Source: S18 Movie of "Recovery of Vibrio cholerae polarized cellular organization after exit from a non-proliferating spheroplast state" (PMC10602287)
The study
Vibrio cholerae is normally a curved, rod-shaped bacterium. With the sugar L-arabinose it turns into round, non-proliferating, wall-deficient cells called spheroplasts. The authors wash the L-arabinose away, place the spheroplasts on agarose pads of minimal medium and film single cells, to test what different cell-wall and division machineries do afterwards.

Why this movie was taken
It tests the division machinery. The strain (EPV390, derived from N16961) carries ftsZ84, a temperature-sensitive allele of ftsZ. FtsZ is the tubulin-like protein that forms the ring at the core of the division apparatus. The cells are kept at 42°C, the non-permissive temperature, to inhibit formation of that apparatus. Most other movies in the study are at 30°C. The view is a single panel of bright-field images, each reconstructed from a stack of 32 focal planes; there is no fluorescent marker. One frame was taken every 5 min, for 150 frames. No clock or scale bar is visible in the frames checked.

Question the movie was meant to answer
After L-arabinose removal, what happens to the shape and size of a spheroplast when the division apparatus cannot form?

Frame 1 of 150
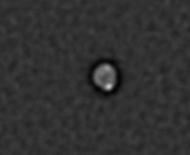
A Vibrio cholerae cell normally holds its curved-rod shape with a thin peptidoglycan wall between its inner and outer membranes. In rod-shaped bacteria generally, MreB-guided synthesis builds the side wall, while FtsZ polymerizes at midcell and recruits the enzymes that build the septum and new poles. L-arabinose has left this cell wall-deficient, so its envelope has lost the scaffold that held the rod. With the sugar washed away, the cell may rebuild its wall, but that wall must be patterned from a near-sphere with no obvious long axis. At 42°C the FtsZ84 protein should fail to form a working ring, so the experiment asks whether growth and shape recovery can proceed without the division apparatus.

The cell now is a single, compact, nearly round spheroplast, with no cylindrical extension or constriction, as expected when turgor and membrane tension are not channelled by a rod-shaped wall. Its slight asymmetry comes from a small, strongly refractile region at one edge, where the outline bulges a little. This could be locally dense cytoplasm, an envelope bleb or a remnant of an old pole; unlabelled bright-field cannot distinguish them. One still frame also cannot show whether the cell is already growing or rebuilding wall.

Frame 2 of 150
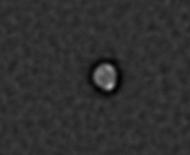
The spheroplast keeps its size and rounded outline over these 5 minutes, with no elongation, constriction or swelling. The envelope therefore seems mechanically stable for now, neither failing under turgor nor yet being remodelled toward a rod. Visible growth is not expected this soon: even if precursor synthesis and wall insertion have restarted, 5 minutes would probably add too little surface to detect, so this stillness does not yet say anything about the loss of FtsZ function.

The refractile region stays at the same edge, still with its slight bulge, which favours a feature attached to or lodged against the envelope over freely drifting cytoplasmic material. Its slight dimming, and the subtle shift in internal texture, could be small movements of cell contents or a change in focus reconstruction.

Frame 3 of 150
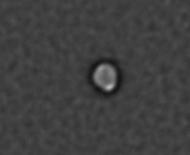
The spheroplast is still holding its rounded form 10 minutes into the movie, with no measurable growth and no constriction. Its outline may reach very slightly further along the axis through the refractile bulge, but this is within frame-to-frame variation and cannot yet be called elongation. A cell restarting wall synthesis would probably first need to rebuild a continuous peptidoglycan layer, which could proceed without changing its outline; a dormant cell would look the same.

The refractile region has now stayed at the same edge through three frames, which strengthens the case for a feature anchored at the envelope, such as a bleb or old-pole remnant, though dense cytoplasm confined there remains possible. The interior looks smoother, with a duller centre, perhaps from redistribution of cytoplasm and nucleoid. Overall image brightness also shifted, so neither this nor the dimming noted earlier is reliable evidence of a change in cell density.

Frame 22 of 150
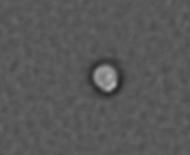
The spheroplast is still in a lag about 105 minutes into the movie, intact but without sustained growth or a chosen long axis. Any increase in its width is barely beyond frame-to-frame variation, and it shows no cylindrical extension or constriction. A growing rod would probably have enlarged noticeably by now, so this cell may be spending the time restoring wall precursors and a continuous peptidoglycan layer, or may be inactive or heat-stressed. Because it has not grown enough to need division, the lag cannot be attributed to FtsZ84.

The refractile material is less fixed than I suggested: it shifts back and forth within the bulging sector, alternates between a compact spot and a short arc, and is more diffuse now. That favours mobile dense contents confined near the envelope, perhaps cytoplasm beside an enlarged periplasm, over a rigid pole remnant. The dull centre has also become less distinct, probably through internal rearrangement, though focus could contribute.

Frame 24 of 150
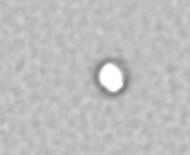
The spheroplast is still in its lag at about 115 minutes, intact and with no clear growth or constriction. Its outline now looks slightly more oval along the axis through the bulge, but its width is unchanged and the added length is only a few percent. The cell is overexposed in this frame, which shifts its apparent edge, so this is not yet evidence of MreB-guided elongation. The overexposure also hides the interior and is no sign of denser cytoplasm or lysis.

The bulging sector keeps its place and its blunt, shouldered outline. Five minutes earlier, its refractile material had resolved into two spots at those shoulders, with a third spot near the cell centre. This fits dense contents that rearrange while the local envelope shape persists, although a small focus change could produce the same spots. The cell has still not reached a stage where missing FtsZ function would show.

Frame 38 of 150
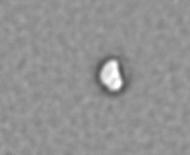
The spheroplast is now changing shape without gaining size, about 185 minutes in, probably as cytoplasm and periplasm redistribute inside one envelope. Over these 70 minutes, the flank beside the refractile bulge straightens, dips inward and then flattens, while the opposite flank stays convex. The body becomes a narrower half-moon, only slightly longer along the axis through the bulge. That oval tendency, which I held back from calling real, now looks genuine, although overexposure exaggerated the cell's earlier width.

Net growth does not explain this, because the visible body covers slightly less area while the dark margin around the whole cell keeps its size. Cytoplasm drawing back from one side as the periplasm thickens there fits best: in a companion recovery at 30°C with labelled compartments, a flank flattened in the same way is lined by a crescent of periplasm. Wall-guided asymmetry, with MreB-directed insertion beginning to define a long axis, remains possible but is less likely without added length. The one-sided dip is not evidence of septation, and the reshaping does not visibly involve division, so the effect of losing FtsZ function remains untested.

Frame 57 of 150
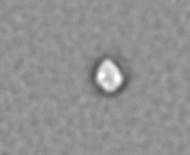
The spheroplast has refilled its flattened side and begun to grow, becoming a broad ovoid with one tapered end by about 280 min. The flank stays flat or slightly notched until about 215 min, then rounds out over the next 35 min or so. Cytoplasm that had drawn back has probably re-expanded, which argues against MreB-directed insertion having already fixed a long axis, though a cell rolling on the pad could look similar. The expansion then carries on past recovery: the visible body ends 15–20% larger in area than at any time in the first two hours, and the dark margin widens with it. The cell is therefore probably adding envelope now, as a still-broad body and not yet as a rod.

The dense contents also rearrange, from along the flat flank, through an oblique central band, to two spots on opposite flanks beside a duller centre. The centre may be nucleoid or a less dense compartment. The paired spots lack any inward furrow, so they are not evidence of a septum.

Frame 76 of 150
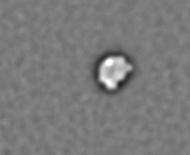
The spheroplast is wrapping its cytoplasm around a fluid pocket and becoming lobed, without building a rod, by about 375 min. A concave pocket opens beside its tapered end between about 295 and 310 min, and cytoplasm then extends along both sides of it. At 330–335 min the body closes all the way round a dark cavity, capped by a small knob. The ring reopens by 340 min, the cavity shrinks to a faint gap by 345 min and is gone by 360 min, leaving the knob and a blunt lobe on either side of an indented flank. A large dense spot beside the cavity moves to the opposite flank as this happens.

The cell's dark outer margin still spans the indentation smoothly, so the pocket is probably enlarged periplasm. Companion 30°C recoveries show the same notch, closed cavity and reopening, with a periplasmic marker filling the pocket, and their titles call it periplasmic engulfment. This engulfment therefore seems not to need a working FtsZ ring. The body also covers about 20% more area than at 280 min, so envelope growth continues. The lobes are not paired across a midcell furrow, so they are not evidence of attempted division.

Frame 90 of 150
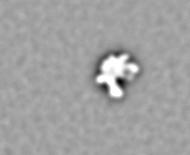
The spheroplast is now growing outward along several axes at once by about 445 min, while remaining one connected cell. From roughly 400 min, the knob and blunt lobe lengthen into stubby arms, while two shorter projections emerge from other shoulders. The cell's long axis increases by about a third, mostly in the last 25 min. Overexposure now thickens the bright areas, but the arm tips really do advance.

The dark margin, which had bridged the indented flank, now bends inward between the arms. The lobes left after engulfment have therefore become growth sites. In *Bacillus subtilis*, rods regenerate from small outward bulges of spherical cells, where MreB lines up with local curvature and reinforces it (PMC5854468). A similar process probably extends these arms, though wall-deficient membrane protrusion remains possible. Companion cells with normal FtsZ at 30°C also pass through an undivided, many-lobed stage, so branching is not itself a sign of lost FtsZ function, and it is too early to read anything into the lack of fission. The narrowed arm bases show no separation. A faint rounded patch, seen beside the former knob at 445 min, could be a bleb or out-of-focus lobe.

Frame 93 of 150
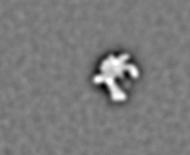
The cell keeps growing through its arms rather than its body over these 15 minutes, reaching about 460 min as a branched but still connected cell. The longest arm lengthens steadily and its tip broadens into a blunt foot, possibly the start of a new branch, while the short arm beside it advances slightly. The former knob grows into a hook, and the arm near it and the main body barely change. Because lower exposure now narrows bright edges, these tip advances are real.

Localized wall insertion, probably MreB-guided, would explain roughly rod-width arms growing from a stable body. The hook could reflect uneven wall insertion, or CrvA, which curves normal *V. cholerae*, or mechanical confinement by a surrounding membrane.

The faint rounded patch now lies apart from the hook, which favours a low-density bleb over an out-of-focus part of that arm. It is probably leftover periplasm: in a labelled 30°C recovery, an equally faint round body beside the growing arms carries the periplasmic marker and no cytoplasmic marker. No arm separates, so growth continues without visible fission.

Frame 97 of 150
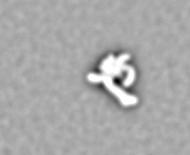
The cell is now elongating fast through two of its arms while the body stays about the same size, reaching about 480 min still connected. The longest arm and the short arm beside it extend in opposite directions and swing toward a common line. Their tip-to-tip span grows by roughly a fifth in the first 10 min, before overexposure begins to exaggerate the cell's edges, and continues to grow afterward. This looks like side-wall elongation of a filament with the old body attached to its flank, probably MreB-guided. The broad foot turns outward but has not split into branches.

The hook lengthens and curls inward toward the longest arm. Following such a rounded path fits confinement by leftover envelope, but uneven wall insertion or CrvA could also do this. The faint patch fades as the hook's tip nears it, so a bleb may have collapsed or become hidden.

The hook's thin neck shows no gap. Substantial growth without visible fission is increasingly consistent with lost FtsZ function, and suggests that these arms can extend without division.

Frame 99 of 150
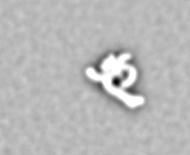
The cell keeps elongating along its two-armed filament to about 490 min, while the old body hardly enlarges. The longest arm and the opposite short arm gain roughly 15% in combined tip-to-tip span in 10 min. Part of this is realignment, as the short arm swings further round to line up with the longest arm, but both tips also advance. Probably MreB-guided side-wall synthesis continues in both, while the body adds little surface. The foot extends on one side only and leaves a blunt heel, so it looks more like a turned tip than a branching one.

The hook also lengthens, and its tip curls in until it meets or overlaps the longest arm. The dark space it encloses is probably leftover envelope or medium, its contrast deepened by the surrounding edges. The longest arm bows slightly away from the hook, so contact may be bending it. The hook's neck now looks thicker and continuous, making septation there less likely. Still no arm separates.

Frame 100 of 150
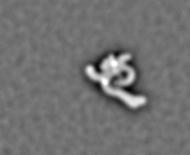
The cell is still extending its arms at about 495 min, and lower exposure now shows them as roughly uniform tubes joined to a patchy, hardly enlarged body. The longest arm's tip advances slightly, even though the dimmer image should make it look shorter, and the opposite arm turns a little more outward. Fairly constant tube width fits side-wall insertion, probably MreB-guided.

The hook lengthens most clearly, its fainter tip curling back toward the body into the previously dark space. A dark gap now separates it from the longest arm, so the contact I described was probably an overexposure effect, and bending by contact is less likely. Its fainter tip may be thinner or lie at another depth.

Dense spots mark the body and the arm junction, perhaps concentrated cytoplasm or overlapping lobes. No gap crosses any arm base, so the branches appear to remain one undivided cell, consistent with lost FtsZ function.

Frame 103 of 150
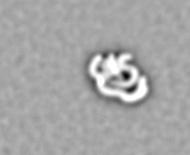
The cell is now folding its two main arms back around its body, reaching about 510 min as a compact, C-shaped tangle that is still connected. The short arm first swings upright, then curls over the body's flank. The longest arm bends most abruptly between about 500 and 505 min, then its tip curves further up beside the hook, nearly meeting it. The straight, two-armed alignment I described was therefore temporary.

So large a turn in 5 minutes is too fast for wall insertion alone. The growing arms probably store bending stress through adhesion to the pad or tethering by leftover envelope, then release it when they slip. Both ends bend toward the same side, which CrvA or uneven wall insertion could also favour.

Some elongation probably continues, but the shortened tip-to-tip span no longer measures it, and overexposure exaggerates thickness. The hook and smallest arm change little. No arm separates, so continued failure to divide remains consistent with lost FtsZ function.

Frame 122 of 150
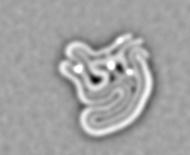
The cell is now growing as a folded filament, and its footprint has roughly tripled by about 605 min. The short arm extends across the old body by about 560 min, while the longest arm sweeps up around the hook, which lengthens alongside it. The slight inward wave already present in the outer filament deepens throughout: it more than doubles by about 540 min, doubles again by 560 min and then folds into a hairpin, as the loop beside it pushes outward while the tips stay clustered on the opposite side. Growth between restrained ends would cause such buckling, fitting dispersed side-wall insertion, probably MreB-guided, better than tip growth. Adhesion or leftover envelope may hold the folds together.

The bright body separates into compact spots as tubes spread between them, so what I called a stable body was probably partly overlapping arms. The spots could be residual spheroplast lobes or dense inclusions. No piece separates, although tight packing could hide septa; extensive growth without visible fission further supports lost FtsZ function.

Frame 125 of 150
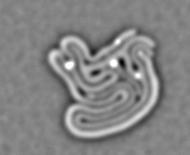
The folded filament is still lengthening along much of its course, reaching about 620 min with nearly 30% more footprint than 15 min ago. The lower hairpin pushes outward as its inner bend stays deep in the coil. The wide, rounded inner loop is squeezed into a narrow, nearly parallel fold, while new gaps open beside neighbouring tubes and the notch on the outer flank sharpens. These steady changes look like buckling as length is added faster than the folds can spread, and they further support dispersed wall insertion, probably MreB-guided. The free tips also advance, despite dimmer exposure that should make tubes look thinner.

The dense spots stay compact, and the two nearest the old body move apart by about a third. They are probably poorly growing spheroplast remnants or inclusions carried by elongating tubes, though folding contributes to the separation.

Tube width stays fairly uniform and no fragment separates, so elongation continues without visible division, as expected if FtsZ84 is inactive.

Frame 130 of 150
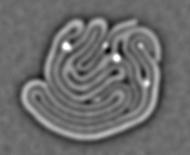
The cell is still elongating as a folded filament, and its footprint is up by roughly half over 25 min, to about 645 min. Expansion is steady, about 8–10% in every 5 min, so the absolute gain rises as the filament gets longer. That is expected if new wall is added all along the filament rather than only at its tips. The lower hairpin lengthens outward in every frame while its inner bend barely moves, and its outer end curves up against the neighbouring flank. The open notch near the free upper arm first narrows, then is driven inward as another deep hairpin. Both changes support buckling from dispersed side-wall synthesis, probably MreB-guided, within a restrained coil.

The arched arm's tip advances down the outer flank, so the break appearing there is probably that tip overlapping a neighbour, not a septum. The upper arm's dense spot ends up about twice as far from its tip, beside a new gap; tube growth or slippage along the surface could explain this. Tube width stays uniform with no fragment separating, so growth continues without visible fission.

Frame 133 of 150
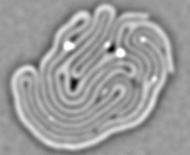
The cell keeps adding length along its folded filament, and its footprint grows by nearly another 30% by about 660 min, though the last 5 min add only about 6% after 9–10% in each of the two before. Tube width stays fairly constant, so this is mainly elongation, probably by dispersed MreB-guided side-wall insertion. The upper loop pushes outward, the lower hairpin curls up against its neighbour, and the once-smooth outer tube gains shallow dents on two flanks, probably new buckles as growth outpaces spreading.

Nested folds are sliding at different rates: the U-bend around the central hairpin moves away from the hairpin's tip, opening a dark wedge, while a slit in the folds opposite closes. A small spot, apparently the same one in successive frames, moves inward along the lower hairpin, probably as an inclusion or attached material carried with a sliding tube.

The arched arm now projects from the outer flank as a blunt free tip, supporting overlap rather than a septum. A bright spot and a tube end look offset in the tangle on that side, but tube connections are unclear there. No fragment separates, consistent with continued FtsZ84 inactivation.

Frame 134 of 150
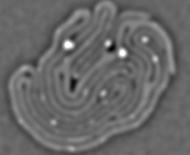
The filament is probably starting to lyse by about 665 min, losing dense cytoplasm while its outline still holds. Within 5 min the contrast between tubes and gaps falls by about half across the coil, most strongly in the inner folds, while the dense spots and the dark gap between two of them stay as strong as before. Dimmer display or a simple focus change would not be expected to spare the spots, so the cell's soluble contents are probably escaping. The footprint gains only about 4%, less than half the earlier rate, so growth is also failing. The lower hairpin and the upper loop still bulge outward, and a gap opens inside the hairpin's outer bend.

Near the arched arm, neighbouring tubes part to leave a narrow slit where a dense spot lay. A similar spot now sits about three tube widths along the adjacent tube; if it is the same spot, it moved quickly as the folds loosened. A tube end already looked offset there 5 min ago, so the envelope might have failed at that site, but no rupture is resolved.

Several small spots stand out along the tubes, probably because the cytoplasm around them has thinned, so they are not evidence of new inclusions. No fragment separates, though the fading core could conceal a septum.

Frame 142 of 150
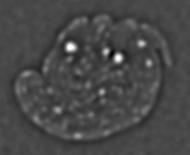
The filament has stopped growing and has probably completed its lysis, losing turgor and the rest of its soluble cytoplasm. Between about 665 and 670 min the already faded folds dissolve into grainy texture almost everywhere, and the footprint drops by roughly 10%. Shrinkage slows after about 680 min and totals about 20% by 705 min, as the wedge-shaped gap closes and the dented outer flank smooths. A focus change could blur folds, but would not explain lasting deflation. Contrast fell before the outline shrank, so leakage of contents probably came first and collapse of the envelope followed.

The dense spots stay bright and draw slightly together, so they are probably insoluble inclusions or remnants retained in a collapsed envelope. The arched arm keeps a visible outline as its neighbour shrinks away.

Fading across the whole coil within about 10 min supports one shared, undivided cytoplasm, as expected without FtsZ function, although separate compartments under the same stress could also fail together. No rupture site is resolved; wall defects from heat, bending or unbalanced synthesis are possible causes.

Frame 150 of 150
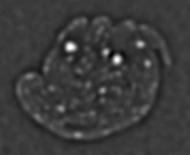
The lysed filament does not recover by about 745 min, and its remains are still slowly deflating. The footprint loses only about another 4% in 40 min, with the lower hairpin and the flank beside the arched arm both drawing inward. The dense spots also creep slightly closer together, as expected for inclusions carried passively by a settling envelope. A thin dark slit opens just inside the outer margin opposite the free tips, probably as emptied folds pull apart.

The scalloped folds and the arched arm keep their outlines without apparent turgor. That suggests rebuilt peptidoglycan is holding their shape, and makes purely membrane protrusions less likely.

Overall, this cell rebuilt tubes and grew greatly, but it became a branched, folded filament with no visible fission, then probably lysed. Shape recovery toward tubes therefore seems possible without FtsZ function. In *Escherichia coli*, *ftsZ84* cells at 42°C also grow for about four mass doublings as filaments and then arrest (PMC4603965), so a long division block may contribute to the end seen here, although one cell without a 42°C control cannot show that.

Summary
*Vibrio cholerae* normally builds its rod with side-wall synthesis, guided by MreB in rod-shaped bacteria generally, while FtsZ organizes septum formation. Here a wall-deficient spheroplast at 42°C, where FtsZ84 should be inactive, stayed compact for over six hours. It became a half-moon by about 185 min, probably as cytoplasm drew back beside an enlarged periplasm, refilled by 250 min and from then on grew slowly, covering 15–20% more area by 280 min. Between 295 and 360 min its cytoplasm wrapped around a pocket, closed over it briefly at 330–335 min and reopened, matching the periplasmic engulfment in companion recoveries. From about 400 min the remaining lobes grew into several arms of roughly rod width. Two arms elongated quickly by 480 min, then folded back around the body by 510 min. Continued lengthening at near-constant width, probably by dispersed side-wall insertion, buckled the restrained filament into hairpins. Its footprint grew by about 8–10% every 5 min until about 655 min, then slowed. Between 660 and 670 min contrast collapsed across nearly the whole coil, before and then with shrinkage, probably through lysis. The remains deflated slowly to 745 min without recovery.

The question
Without a working division apparatus, this spheroplast left its rounded form, grew several tubular arms and became a very large, branched, folded filament instead of a population of separate rods. The movie answers partly. Frames 64–70 show an engulfment-like step, frames 80–100 tube formation and branching, frames 103–133 great enlargement (about eightfold in footprint) without visible fission, and frames 134–150 probable lysis. Companion cells with normal FtsZ at 30°C also flatten, form pockets and grow arms, but then split into many short rods; in one, pieces separate by about an hour after its arms appear, whereas here none separates in more than four hours. Engulfment, tube formation and growth therefore seem not to require FtsZ function, branching is not specific to its loss, and producing separate normal-sized rods probably does require it. One cell without a 42°C *ftsZ*⁺ control cannot separate FtsZ loss from heat, and unlabelled images neither confirm ring loss nor exclude septa hidden in the coil.

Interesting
1. The filament buckled into nested hairpins while its tips stayed clustered, and its footprint grew in proportion to its size. This suggests growth along its length against adhesion or leftover envelope; I am fairly confident of buckling and dispersed growth, less of the restraint. Pulse-labelling with fluorescent D-amino acids, an outer-membrane dye and softer pads would test this.

2. Several arms arose from lobes left after the engulfment-like step. The step may create curved sites that recruit MreB, as bulges do in spherical *Bacillus subtilis* (PMC5854468), setting several growth axes. The sequence is clear but the causal link is speculative, since other companion cells recover without engulfment. Fluorescent MreB with cytoplasmic and periplasmic markers would test it.

3. Growth slowed, tube contrast halved by 665 min while dense spots persisted, and only then did the coil shrink. This suggests leakage from one shared cytoplasm around insoluble inclusions; I am fairly confident of lysis, less of continuity or spot identity. In *Escherichia coli*, *ftsZ84* filaments also arrest after about four doublings at 42°C (PMC4603965), so the block itself may limit growth. Cytoplasmic GFP photobleaching before collapse, propidium iodide with faster imaging, and a 42°C *ftsZ*⁺ control would test these.

